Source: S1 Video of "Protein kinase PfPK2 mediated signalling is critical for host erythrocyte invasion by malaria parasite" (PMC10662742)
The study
The authors made a P. falciparum line (PfPK2-loxP) in which adding rapamycin at the ring stage removes the PfPK2 gene, and asked what this kinase does in the blood-stage cycle. DMSO is the solvent control, so the kinase is kept.

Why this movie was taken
It is the DMSO control for live imaging of merozoites, the parasite form released from mature schizonts, among fresh human erythrocytes. Schizonts were held back with the PKG inhibitor ML10, which was washed off before imaging at 37°C on a concanavalin A-coated glass-bottom slide. Single panel, greyscale transmitted light; no fluorescent marker is shown. The large rounded cells are erythrocytes. Images were typically taken every 2 s; the printed clock runs from 0 to about 10 min over 301 frames. A scale bar is drawn at lower right, but its length is not given.

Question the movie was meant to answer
When the kinase is present, what happens between merozoites and erythrocytes, how do the shapes of the erythrocytes behave, and when?

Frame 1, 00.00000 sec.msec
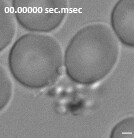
A schizont has already ruptured, leaving its merozoites beside fresh erythrocytes, so the movie starts at the search for a new host cell. The dark mass in the debris is probably the residual body with its haemozoin crystals, and the small refractile bodies around it are probably free merozoites, although not every one can be told from membrane remnants. Washing off ML10 restored PKG activity and allowed this egress.

From other work, a merozoite first binds loosely and can dent the erythrocyte through adhesins and its actomyosin motor. It then turns its apical end to the membrane, discharges micronemes and rhoptries, builds the AMA1–RON2 junction and drives itself in, usually within about half a minute. The host often then shrinks into a spiky echinocyte and recovers over minutes. Free merozoites stay invasive only briefly. This control, with PfPK2 kept, sets the normal order and timing of those steps.

Right now the parasites are at the contact stage. One small rounded body, probably a merozoite, sits in the cleft between the two central erythrocytes against the edge of the left one, and others lie along the lower border of the right one. Both hosts keep smooth outlines without spikes; the right cell's slight oval shape alone does not show deformation by parasites. One frame cannot establish attachment or entry.

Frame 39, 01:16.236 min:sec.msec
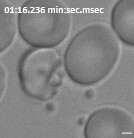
The left erythrocyte has become the host: a merozoite has probably entered it, and its membrane is now buckling and contracting in echinocytosis. The merozoite from the cleft moves onto this cell by 4 s, and shallow dents shade the host from 6 to 10 s, which fits pre-invasion deformation. It rests near the margin facing the right neighbour at 12 s, fades in place and is gone by 22 s. This fits entry: in other work about 10 s of deformation and 10 s of entry precede echinocytosis by roughly 30 s (PMC4344246). No junction is seen, and failed invasion can also cause echinocytosis.

The cell stays smooth until about 32 s. Dimples appear by 36–38 s, a crease crosses it by 46–50 s, and by 1:16 the fold is deep and the outline area is about 18% below its start. Rhoptry material entering the host membrane is a likely cause. A second probable merozoite reaches the same side at 34 s and overlaps the host from 36 s, fading by 46 s; the rounded body in the fold from 54 s could be that parasite or bulging membrane.

The right erythrocyte stays smooth and keeps its area, although another probable merozoite lingers at its lower border and touches it at 54 s to 1:02. The dense mass becomes compact at 12 s, supporting residual-body haemozoin, then leaves the field.

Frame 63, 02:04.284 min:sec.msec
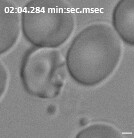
The responding erythrocyte goes through the sharpest phase of its echinocytosis in this interval, then begins to ease. Its fold changed little until about 1:32. By 1:40 the cell had contracted, with an angular outline, a point on the side away from the fold and small bumps where it touches the upper neighbour. That shape held until about 1:56, with the outline area about a quarter below its start; by 2:04 the point and bumps have softened, while the folded side stays lobed. The peak therefore came roughly a minute after the first dimples.

Spread across the whole cell, the distortion fits an altered membrane and membrane-skeleton tension better than local pushing by a parasite. In other work, rhoptry material added to the host membrane is a likely trigger, while blocking the potassium channel proposed to drive water loss made no difference (PMC8206130). The softening is too brief to call recovery. The rounded body in the fold has become irregular lobes, favouring bulging membrane; the broad central shading is probably a dimple. No internal parasite can be identified.

The neighbours stay smooth. The probable merozoite at the right erythrocyte's border touches it again at 1:22, comes away and drifts out of the field by about 1:40, leaving no deformation. Another stayed put as the lower erythrocyte slid past, arguing against firm attachment.

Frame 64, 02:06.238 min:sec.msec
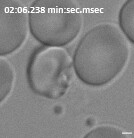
The echinocytic erythrocyte is still deformed and keeps easing, but only slightly in these 2 s. Its central dimple has become fainter, and the shoulder between its upper and right-hand neighbours is now a smoother slope. The main fold and the irregular lobes on its lower right side persist, and the cell is no wider, so there is no sign yet that it has regained volume. Relaxing membrane-skeleton tension would probably flatten a shallow dimple before a deep crease, although a slight tilt or focus change could also fade the shading.

The cells and free bodies shift sideways almost together, so this is drift of the field, not parasite motility. Against that drift, the lower erythrocyte moves slightly away from the nearby probable merozoite, again arguing against firm attachment. The neighbouring erythrocytes stay smooth, and no internal parasite can be identified in the deformed cell, so entry remains unproven.

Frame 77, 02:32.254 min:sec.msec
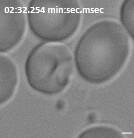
The affected erythrocyte is now clearly recovering from the peak of its echinocytosis: its membrane smooths and its outline rounds while one fold persists. The lumps on its lower right side subside mostly between 2:10 and 2:24, and by 2:32 the cell is slightly wider than at the peak and nearly circular. The broad dimple has flattened, but the crease remains and sharpens into a narrow slit, supporting the idea that shallow distortions relax before deep ones. Relaxing membrane-skeleton tension probably drives this, and unfolding alone could widen the cell without volume gain; a focus shift may sharpen the slit.

A small dark body persists at the lower right edge, roughly the size of the free merozoites. It could be a parasite or a remaining membrane lobe, so entry is still unproven.

The neighbours keep smooth outlines. The lower erythrocyte brushes the nearby probable merozoite around 2:28 and separates by 2:32 without visible denting, so that contact shows no firm attachment.

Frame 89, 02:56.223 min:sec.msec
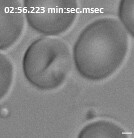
The affected erythrocyte keeps recovering, but more slowly, and its membrane smooths more than the cell enlarges. The side branch of the crease toward the right neighbour fades by about 2:44, and the flattened top rounds after the upper neighbour moves away at 2:36; it stays rounded when they touch again at 2:56. The main slit persists, so this deepest fold probably still holds excess membrane while the membrane skeleton relaxes.

The dark body at the lower right edge has softened into diffuse shading. That favours a membrane lobe, although a parasite moving out of focus would look similar, so entry remains unproven.

The probable merozoite that had lain just below the affected cell since about 46 s comes loose at 2:38 and changes contrast as its height changes. It passes below the affected cell, touches the far left neighbour's border at 2:46–2:48, separates and reaches the edge of the field by 2:56. This fits suspended movement and at most brief contact. The other moves with the general drift, probably held on the coated glass, while the lower erythrocyte touches it without denting. The other erythrocytes stay smooth.

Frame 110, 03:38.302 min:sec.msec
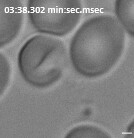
The affected erythrocyte is reorganising its remaining distortion rather than simply rounding up: small lumps merge into one smooth, cup-like fold. The slit lengthens by about 3:10 and persists, while a pale hollow beside it extends toward the right neighbour, bordered below by a thick, curved rim that is distinct by 3:24. The outline area changes by less than about 2%, so the footprint has stopped recovering; the membrane skeleton may be relaxing into a shape that gathers the excess membrane in one place. The right neighbour's centre also brightens through this interval, so slow focus drift accounts for some of the stronger contrast of slit, hollow and rim.

The shading at the lower right has joined this rim, which further favours host membrane over a parasite there. Entry remains unproven.

Where the upper neighbour presses, the boundary flattens by 3:10, rounds on near-separation at 3:32 and flattens again by 3:38, so the membrane still yields reversibly. The lower erythrocyte draws away from the remaining probable merozoite undeformed, and the other erythrocytes show no echinocytosis.

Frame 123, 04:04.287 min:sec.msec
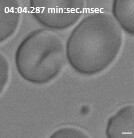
The affected erythrocyte keeps its cup-like fold, and its recovery does not visibly advance. The long slit, pale hollow and thick curved rim hold almost unchanged until 4:02. By 4:04 the rim and hollow have blended into a nearly continuous oval outline and the slit looks shorter and blurred, but the change comes in a single 2 s step in which the right neighbour's bright centre fades just as abruptly. A focus shift is therefore the main explanation, and a fold springing open cannot be claimed. At a similar focus around 2:16 the same cell was lobed and irregular, whereas now it is a smooth oval with one crease, so its membrane skeleton has relaxed over the past two minutes. Its outline area has barely changed since about 3:00, so volume recovery is not shown. No internal parasite can be identified.

Another erythrocyte moves further into the field at lower right, with small bumps along its edge from about 3:52. It may be mildly echinocytic, but its earlier history is unseen, so a parasite cause is only a guess. The remaining probable merozoite stays free, and the right neighbour stays smooth.

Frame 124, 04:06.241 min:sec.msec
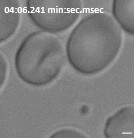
The affected erythrocyte shows no further recovery in these 2 s. Its crease is slimmer, smoother and slightly longer, still running toward the margin facing the right neighbour, where the outline remains weak and slightly kinked. The deepest fold is therefore still holding excess membrane. The thick rim has not returned, but focus has not returned either, since the right neighbour's centre stays as faint as at 4:04; the rim's absence therefore says little about the fold.

The upper neighbour slides down and to the left, and the affected cell shifts down while the right erythrocyte stays almost still. This probably reflects pushing between crowded cells, so the small outline change does not show volume recovery.

The erythrocyte at lower right keeps its bumpy edge, and the probable merozoite remains free. The right neighbour stays smooth, and no internal parasite can be identified.

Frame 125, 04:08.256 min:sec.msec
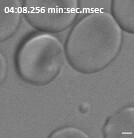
The affected erythrocyte has probably not recovered further in these 2 s. It still carries its fold on the side facing the right neighbour, and its outline is about the same size. The crease now looks like a broad, soft hollow with a small bright patch below it and a notch in the margin, but every cell and the free body change contrast together, so focus has shifted and the crease cannot be said to have opened. At this focus the affected cell has a much thicker, more strongly shaded edge than its flatter-looking neighbours, which suggests it is taller or tilted, as a contracted, cupped cell could be. The bright patch could be the raised lip of the fold or a parasite inside the cell; one frame cannot separate them, so entry remains unproven.

The probable merozoite stays free as a small, rounded, refractile body. The right neighbour remains smooth, and the lower-right erythrocyte keeps its uneven edge.

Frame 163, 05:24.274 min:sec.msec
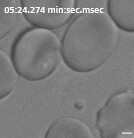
The affected erythrocyte has moved into a slow late phase of recovery, in which its margin smooths while its fold barely relaxes. The notch facing the right neighbour fills in by about 4:20 and stays filled, and the thick edge gradually thins. The cell is no wider, at about four-fifths of the right erythrocyte's area throughout, so this fits gradual membrane-skeleton relaxation better than volume gain, although focus drift probably accounts for some of the thinning. The hollow persists and looks only slightly shallower.

The bright patch beside it has become a compact spot that keeps its place in the cell for over a minute, with a faint dark border from about 5:08. A newly internalised parasite is therefore a real possibility, but the lip of the fold could also hold its place; entry was not seen and remains unproven.

The left neighbour drifts into contact by 4:46 and flattens the affected cell's side only slightly. The lower-right erythrocyte now shows more of its margin, with sustained scalloping that strengthens the case for echinocytosis of unknown cause. The remaining probable merozoite stays free, and its chance of invading is probably falling.

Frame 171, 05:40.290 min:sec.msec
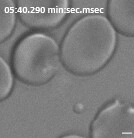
The affected erythrocyte stays in its slow late recovery, with no clear gain in volume and its main fold still holding excess membrane, and it may hold a parasite. From about 5:28 to 5:38, while cell edges are thin and sharp, the spot beside the fold resolves into a small body with a bright centre and a darker ring, fixed in its place in the cell. It is close to the free merozoite in size, so a newly internalised parasite in its vacuole is now at least as likely as an uneven fold lip; entry was not seen and a membrane vesicle remains possible. By 5:40 the spot becomes an irregular, elongated patch, the hollow looks broader and the margin below it weaker, but the neighbours and the free body change contrast too, so a focus shift explains much of this and renewed buckling cannot be claimed.

The upper neighbour separates slightly, and the affected cell's top stays round without its support. The lower-right erythrocyte shows a distinct pointed projection from about 5:30, supporting echinocytosis, although its side scallops become less evident, through partial relaxation, rotation or focus. The probable merozoite remains unattached to any erythrocyte, and the right neighbour stays smooth.

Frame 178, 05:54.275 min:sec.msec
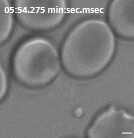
The affected erythrocyte keeps its fold and its size, and its hollow is beginning to look like an off-centre version of a normal red-cell dimple. The patch beside the hollow stays distinct until about 5:48, then spreads and fades into a smooth, curved rim by 5:54, while the weak margin facing the right neighbour becomes nearly continuous. Relaxation of the membrane skeleton could contribute, but focus drifts over the same seconds and broadens every cell's edge, so most of this smoothing is probably optical. A parasite and a fold lip would both blur this way, so the patch's fading does not bear on entry, which remains unproven.

The left neighbour separates, and the affected cell's freed side stays round. The lower-right erythrocyte keeps its pointed projection and now shows a concave edge beside it, which supports persistent echinocytosis of unknown cause. The probable merozoite only follows the general drift, and the right neighbour stays smooth.

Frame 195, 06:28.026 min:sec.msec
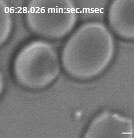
The affected erythrocyte is still in slow late recovery: it keeps an off-centre hollow and gains no width, so relaxation of its membrane skeleton continues without visible volume recovery. The patch beside the hollow is distinguishable again from 6:00 to about 6:16, in the same place, so a fixed structure lies there. By 6:28 it blends into a smoother rim that ends in a slight corner facing the right neighbour. Focus is softening too, so an internal parasite and a fold lip cannot be separated here, and entry remains unproven.

The upper neighbour slides into the gap above the central pair, and the right erythrocyte flattens slightly where they meet, as a normally pliable cell would.

The lower-right erythrocyte's point becomes blunter, and its concave edge gives way to a straighter, angular margin by 6:12. Partial relaxation or rotation could explain this, but the angular outline suggests echinocytosis persists. The probable merozoite remains free, brighter and smaller through defocus, with no visible attachment.

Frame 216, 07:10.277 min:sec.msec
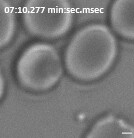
The affected erythrocyte is almost at a plateau in its recovery. About six and a half minutes after the first dimples, it keeps its off-centre hollow and shows no gain in width, so volume recovery is still not visible and its membrane skeleton is relaxing very slowly, if at all. The slight corner facing the right neighbour is rounder by 7:10, but that margin varied in between, so this is at most minor smoothing. The patch on the lower rim sharpens again from 6:36 to 6:48, softens, and returns by 7:10 in the same place. A fixed fold lip passing through focus explains this, but so could a parasite held inside; entry remains unproven.

The upper neighbour slides away from the right erythrocyte, whose flattened side becomes rounder, showing a normal elastic response to contact. The lower-right erythrocyte keeps a blunt point and uneven edge, so its echinocytosis probably persists. The probable merozoite only follows the general drift and stays unattached.

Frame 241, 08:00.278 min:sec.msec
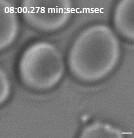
The affected erythrocyte stays near its plateau: its width is unchanged, so volume recovery is still not visible more than seven minutes after the first dimples. The corner facing the right neighbour is sharpest at about 7:36, with a straightened side above it, then rounds by 7:52, so this margin still fluctuates. The patch on the lower rim is compact until 7:36, then draws out into a smooth crescent bordering a broad, off-centre hollow by 8:00. Flattening of a fold lip or a small tilt of the cell over a parasite could each do this, and entry remains unproven. The upper neighbour moves away and the affected cell's top stays round.

The lower-right erythrocyte moves against the general drift, reaches the probable merozoite at about 7:20–7:24, draws back and lies beside it again by 8:00. The parasite dims during the first contact but only follows the drift and causes no visible dent, so proximity does not show attachment. The erythrocyte's angular, uneven margin carries a bright point that moves with it, probably a membrane projection of persistent echinocytosis, although an adhering parasite is possible.

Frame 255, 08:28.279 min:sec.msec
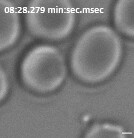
The affected erythrocyte's cup briefly opens sideways and then closes again, so its membrane is still mobile near the plateau of recovery. By 8:10 to 8:14, as the cell lies closest to the right neighbour, its hollow reaches the margin facing that cell and the rim there almost disappears. By 8:24 the cells have separated and a thin rim is visible again; at 8:28 the outline is nearly circular around a more central hollow. The neighbours keep the same contrast and the cell is no wider, so this looks like a cupped cell tilting or flexing rather than a focus change or volume gain. The patch on the lower rim forms the blunt end of the open crescent, then merges into the rim as it closes. Membrane at the fold clearly moves there, but a parasite inside is not excluded and entry remains unproven.

The upper neighbour slides down almost to contact without clearly denting the affected cell.

The lower-right erythrocyte moves away from the probable merozoite without pulling it along, arguing against firm attachment. Its bright point spreads into a ridge along a flattened edge, which favours a membrane fold over an adhering parasite; its echinocytosis probably persists.

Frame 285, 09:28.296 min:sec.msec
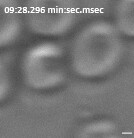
The affected erythrocyte remains a shallow cup at its recovery plateau, with no width gain up to 9:18, almost nine minutes after the first dimples. The nearly closed rim at 8:28 was not a lasting step: the margin facing the right neighbour is straightened and slightly cornered by 8:38 to 8:48, and the hollow is clearly off-centre again by 9:08. The membrane skeleton probably still flexes around a residual fold without regaining volume. The patch on the lower rim stays a smooth band; at this soft focus a fold lip and an internal parasite would look alike, so entry remains unproven.

At 9:28 the cell looks like an open "C", but every cell blurs at once, so a focus jump explains this, not renewed collapse. The right neighbour's smooth ring and central dimple at this focus fit a normal biconcave cell.

The lower-right erythrocyte's ridge gathers into a bright point by 8:48, probably one projection seen at changing angles, so its echinocytosis likely persists. It slides beneath the probable merozoite by 9:08 without carrying it along; the parasite's fading at 9:28 is defocus, not invasion.

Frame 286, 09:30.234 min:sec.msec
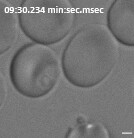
The affected erythrocyte now looks like an invaded cell late in its echinocytosis: it probably holds a parasite beside its residual fold. With focus restored, a small ring-edged body about the size of a merozoite lies inside the outline, just below the oblique hollow, where the ringed spot was resolved at about 5:28–5:38 and the patch kept reappearing. The in-focus neighbours show nothing like it, so a newly internalised parasite in its vacuole is the best explanation. A membrane vesicle is still possible, and entry itself was never clearly seen; the body has come back into focus rather than arrived in these 2 s.

The outline is continuous at this focus, so the open "C" was optical, but the hollow runs along the same line as the slit did at 4:02, so the fold has not gone. The cell remains about a fifth smaller in area than the right neighbour and thick-edged, so its recovery is incomplete.

The lower-right erythrocyte stays creased, with a bright point. A small rounded body at its upper edge is probably the free merozoite, though a membrane projection is possible; contact alone does not show attachment.

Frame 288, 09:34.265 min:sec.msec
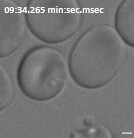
The affected erythrocyte keeps its ring-edged body through these 4 s, strengthening the case that it holds a newly internalised parasite. The body stays below the oblique hollow as the whole cell moves. Its centre brightens and its dark border becomes clearer, probably because focus shifts slightly rather than because the parasite changes. A parasite in its vacuole would be carried along like this, but a membrane vesicle would be too, and entry was never seen.

The host's recovery has not visibly advanced: its hollow and size are unchanged. The upper neighbour separates, and the affected cell's top stays round without that contact.

The small body beside the lower-right erythrocyte follows the general drift while that cell and its bright point lag and move away. This independent movement favours the free merozoite over a membrane projection and argues against firm attachment. The erythrocyte's margin stays angular, with a corner and a concave stretch beside it, so its echinocytosis probably persists.

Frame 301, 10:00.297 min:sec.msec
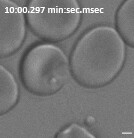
The affected erythrocyte ends the movie at its recovery plateau, still a shallow cup of unchanged size and probably carrying a newly internalised parasite. After focus shifts by 9:38, the ring-edged body becomes a compact bright spot beneath the hollow and keeps that place to 10:00, just as the spot looked before and after it resolved into a ring near 5:30. The earlier recurring patch was therefore probably this body, though a vesicle is possible and entry was never clearly seen. The margin facing the right neighbour weakens again while other cells' outlines stay closed, so the residual fold probably still reaches that edge. The upper neighbour returns to near-contact by 9:42 without denting it.

The lower-right erythrocyte separates from the probable merozoite by 9:48 and slides away, leaving it behind, free after ten minutes. Its angular peak suggests persistent echinocytosis of unknown cause.

In this control, the merozoite dented its host at 6–10 s and was lost from view by 22 s, dimples appeared by 36–38 s, distortion peaked around 1:40–1:56, and slow, incomplete recovery followed while the immediate neighbours stayed smooth.

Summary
Once PKG inhibition is lifted, merozoites leave the schizont and must quickly bind and enter a new erythrocyte. In other work the host is deformed for about 10 s, entry takes about 10 s, and echinocytosis starts roughly 30 s later (PMC4344246), probably because rhoptry material alters the host membrane; blocking the potassium channel proposed to drive water loss did not stop it (PMC8206130). At 0 s egress is already over and probable merozoites touch two smooth erythrocytes. Only the left one responds: a probable merozoite moves onto it by 4 s, shallow dents surround it at 6–10 s, and it fades in place and is gone by 22 s. Dimples appear by 36–38 s and a crease by 46–50 s, as a second probable merozoite overlaps the same side from 36 s. Contraction and angular distortion peak at about 1:40–1:56, with the outline area about a quarter below its start. The membrane then smooths, clearly by 2:32, while a deep fold persists as a cup; the apparent opening at 4:04 was a focus step. The outline area barely changes after about 3:00, and further smoothing is slow. A ring-edged body, probably an internalised parasite, is resolved beside the fold at about 5:28–5:38 and again at 9:30–9:36, and stays there as a bright spot to 10:00. The cell is still clearly smaller in outline than at the start, by roughly a sixth.

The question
The movie answers this largely, for one cell. With PfPK2 kept, a merozoite contacts an erythrocyte (0–4 s), dents it (6–10 s), and is lost from view where it rested (14–22 s). The host is smooth again until about 32 s, then dimpled (36–38 s), creased (46–50 s), deeply folded (1:16) and maximally distorted (1:40–1:56), and recovers incompletely (2:32 to 10:00). The right erythrocyte, touched at 0 s and again at about 54 s to 1:22, stays smooth. Entry is inferred: the order and timing match successful invasion, and the enclosed body at 5:28–5:38 and 9:30–10:00 supports it, but no junction or penetration is seen, and failed invasion can also cause echinocytosis. It is also unclear whether the enclosed body is the first merozoite or the second. One responding cell, without the rapamycin comparison, cannot show what the kinase contributes.

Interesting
1. The lasting fold lies on the side where the merozoite rested at 12 s, and the ring-edged body sits beside it at 5:28–5:38 and 9:30–10:00. Entry may leave a local weakness in the membrane skeleton, or the parasite may hold the fold in place. I am fairly sure of the association and unsure of the cause; fluorescent merozoites, a labelled host membrane and 3D imaging would test it.

2. A second probable merozoite overlaps the same host from 36 s, just as it begins to buckle. It may have attached, been trapped in the fold, or merely lain above or below. I am fairly sure it reached the cell and unsure of its fate; the same fluorescent, 3D imaging would follow each parasite.

3. The lower-right erythrocyte is bumpy or angular from about 3:52 to the end, with no parasite event seen. It could be an earlier invasion, a failed one, or spontaneous damage. Its deformity is fairly certain, its cause unknown; wider-field imaging from before egress, calcium dye and parasite-free controls would separate these.

4. A probable merozoite stays free for about ten minutes, despite passing contacts with erythrocytes. It may have lost invasive capacity or be held by the coated glass. I am fairly sure it never attaches firmly, and less sure why; viability and microneme-secretion reporters, with and without concanavalin A, would help.

